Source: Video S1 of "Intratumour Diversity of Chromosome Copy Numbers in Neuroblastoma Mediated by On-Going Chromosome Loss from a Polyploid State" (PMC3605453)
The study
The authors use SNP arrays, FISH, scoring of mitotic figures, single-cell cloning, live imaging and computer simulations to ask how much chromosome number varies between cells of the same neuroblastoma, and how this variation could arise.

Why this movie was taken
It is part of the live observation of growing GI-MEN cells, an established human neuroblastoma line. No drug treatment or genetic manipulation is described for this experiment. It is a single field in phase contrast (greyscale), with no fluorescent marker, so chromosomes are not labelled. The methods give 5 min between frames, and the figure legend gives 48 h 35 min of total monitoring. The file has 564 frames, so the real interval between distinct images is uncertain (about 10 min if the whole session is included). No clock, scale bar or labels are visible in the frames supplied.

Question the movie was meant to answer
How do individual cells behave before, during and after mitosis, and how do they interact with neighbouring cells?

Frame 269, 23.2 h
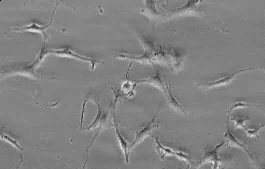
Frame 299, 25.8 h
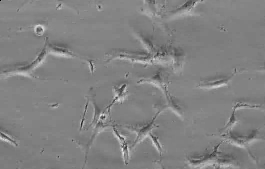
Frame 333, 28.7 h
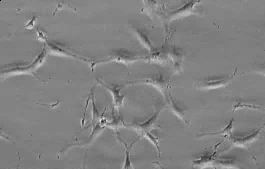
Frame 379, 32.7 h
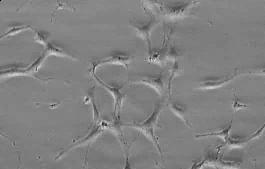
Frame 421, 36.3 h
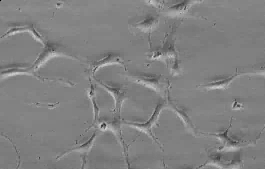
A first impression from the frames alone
A cell sheds a ball of cytoplasm as it enters mitosis; the ball moves onto a neighbour and breaks up there. Seen: the descending process lets go at 22.0 h and collapses by 22.8 h into a small phase-bright, dark-centred sphere against the rounding mother. It leaves by 24.2 h, before the two-lobe stage at 24.7 h, and lodges on the V-shaped neighbour. It stays refractile there for many hours and breaks into granules at about 37 to 39 h. Known: rounding cells normally draw in or leave thin retraction fibres. A whole process forming a detached ball that passes to a neighbour is less expected. Inference: this may be a route for moving cytoplasm, or even a micronucleus or chromatin, between neuroblastoma cells, followed by engulfment and digestion. A fragment stuck on top of the neighbour and degrading would look the same.

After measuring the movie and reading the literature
Rounding tumour cell drops fragment onto a neighbour
As one neuroblastoma cell rounded up to divide, a side process that probably included an older loose fragment balled up, came free and moved within about 25 minutes onto a neighbouring cell, where about 13 hours later it stretched into a row of granules.

What cannot be tested comes first: in unlabelled phase contrast at this resolution, engulfment, digestion, DNA content and cytoplasm exchange are all open.

The transfer itself is real, and seen once in 11 mitoses. A rod hanging at the corner of a cell about to divide loses its lower hold at about f254-260, contracts into a small bright ball (f261-264), springs up against the rounding mother and stays there until f278. In the next five frames, about 26 min, it moves to the V-shaped neighbour, one object in every frame, just before the mother becomes two-lobed. It then travels with the neighbour; its dark core divides, elongates and turns granular at about f432-446.

"A cell sheds a ball as it enters mitosis" is only part of the story. A compact body already occupied that place from the first hour or so and was itself a bright sphere at about 7 h. The mother joined it later, and it was drawn out into the rod. A kymograph shows a continuous band up to release. The ridge tracker failed after f175, but a halo profile keeps the rod's thickest part at the same height in 12 of 14 windows across the gap; in 2 of 14 the mother's edge dominates. The ball condensed at that height. I infer that much of it was an older fragment, perhaps with added mother cytoplasm.

Towing is the simplest reading of the movement: the ball met another cell's process and moved beside it while that cell also rounded. This is not proven.

Of the other 10 mitoses, 4 left a process piece behind that swelled or respread and persisted: one lasted to the end, one was reached by a daughter, one moved and joined other remains, one respread nearby. The remaining 6 were negative, unclear or unscorable. One further piece came off a non-dividing cell and was later drawn into the V-shaped cell, so mitosis is not required, and no interphase rate was measured.

The mother is the paper's own example of failed cytokinesis (Fig 1C), where rod and ball are visible but unmarked; the passages searched do not mention them. One cell cannot link the two.

Large nucleus-free pieces released by retraction, fibre severing at mitotic rounding and neighbour uptake of migrasomes are published. What remains new is the mitotic timing and one visible handover. Next: two-colour co-culture with H2B and membrane labels, comparing dividing with non-dividing cells.

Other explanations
1. The whole ball is freshly shed mother cytoplasm (about 20%). For: the rod joins the mother's corner for hours and lets go as she rounds; 4 of the other 10 mitoses also leave a process piece. Against: the older body at the same height and condensation there.

2. An independent fragment that only stuck to the mother and never fused (about 12%). For: at f253-264 its upper end is at a junction shared with the right-hand cell's process. Against: the continuous dark line from the mother at f194-245.

3. Apoptotic body or small dying cell (about 3%). Against: it spread into a rod and re-rounded, with no dying parent in view.

4. Different objects before and after transfer (under 1%): refuted by f279-285.

Fate: taken up by the V-shaped cell versus stuck on top and flattening, about 60:40. It moves with the cell and later loses its sphere shape. Phase contrast cannot decide.

Link to the mother's failed cytokinesis: one cell, no test; coincidence is the default. The 4 other piece-leaving cells were not shown to fail division.

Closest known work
Nearest: PMC11906356 (opened by passages), blebbisomes. Same: large nucleus-free pieces (average 10 µm, up to 20 µm) left attached at a single retraction event, joined by a thin tube that is severed; in its Video 4 the cell divides after leaving one. Differs: tied to migration and marked by blebbing (not resolvable here). What is left as new here: timing at mitotic rounding (5 of 11 mitoses including the index) and one visible handover to another cell.

PMC7614879 (opened by passages): contractile mitotic rounding with oncogenic Ras severs thin retraction fibres; no large piece or transfer in the passages read.

PMC11473597 (opened by passages): migrasomes, about 2 µm, detach and are taken up by or stick to neighbours; migration-dependent.

PMC3521006 (opened by passages): neuroblastoma time-lapse of nuclei; nothing similar found.

Abstracts only: PMC7521479, PMC10165398 (rounding), PMC7994562 (midbody remnants engulfed by non-sisters; the ball here leaves before the two-lobe stage).

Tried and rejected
Centroid trackers jumped to the mother or the neighbour's process. Chained template matching stuck in place and failed to follow the ball's visible drift, so its apparent support for continuity is discarded. A ridge tracker validated on that drift lost the older body after about f175. The halo profile added in review supports continuity in 12 of 14 windows and not in 2; the script stopped at an empty last window after printing these. Thresholded piece counts on the neighbour mix with its own dark body. The ring fit is too coarse for a volume ratio. Mitoses were listed by eye; interphase shedding was not counted, so no rate comparison with non-dividing cells exists, and one piece did come off a non-dividing cell. Searches on cytoplasts, phagocytosis in neuroblastoma, mitotic migrasomes, entosis and detached tails gave no direct match; then the limit was reached.

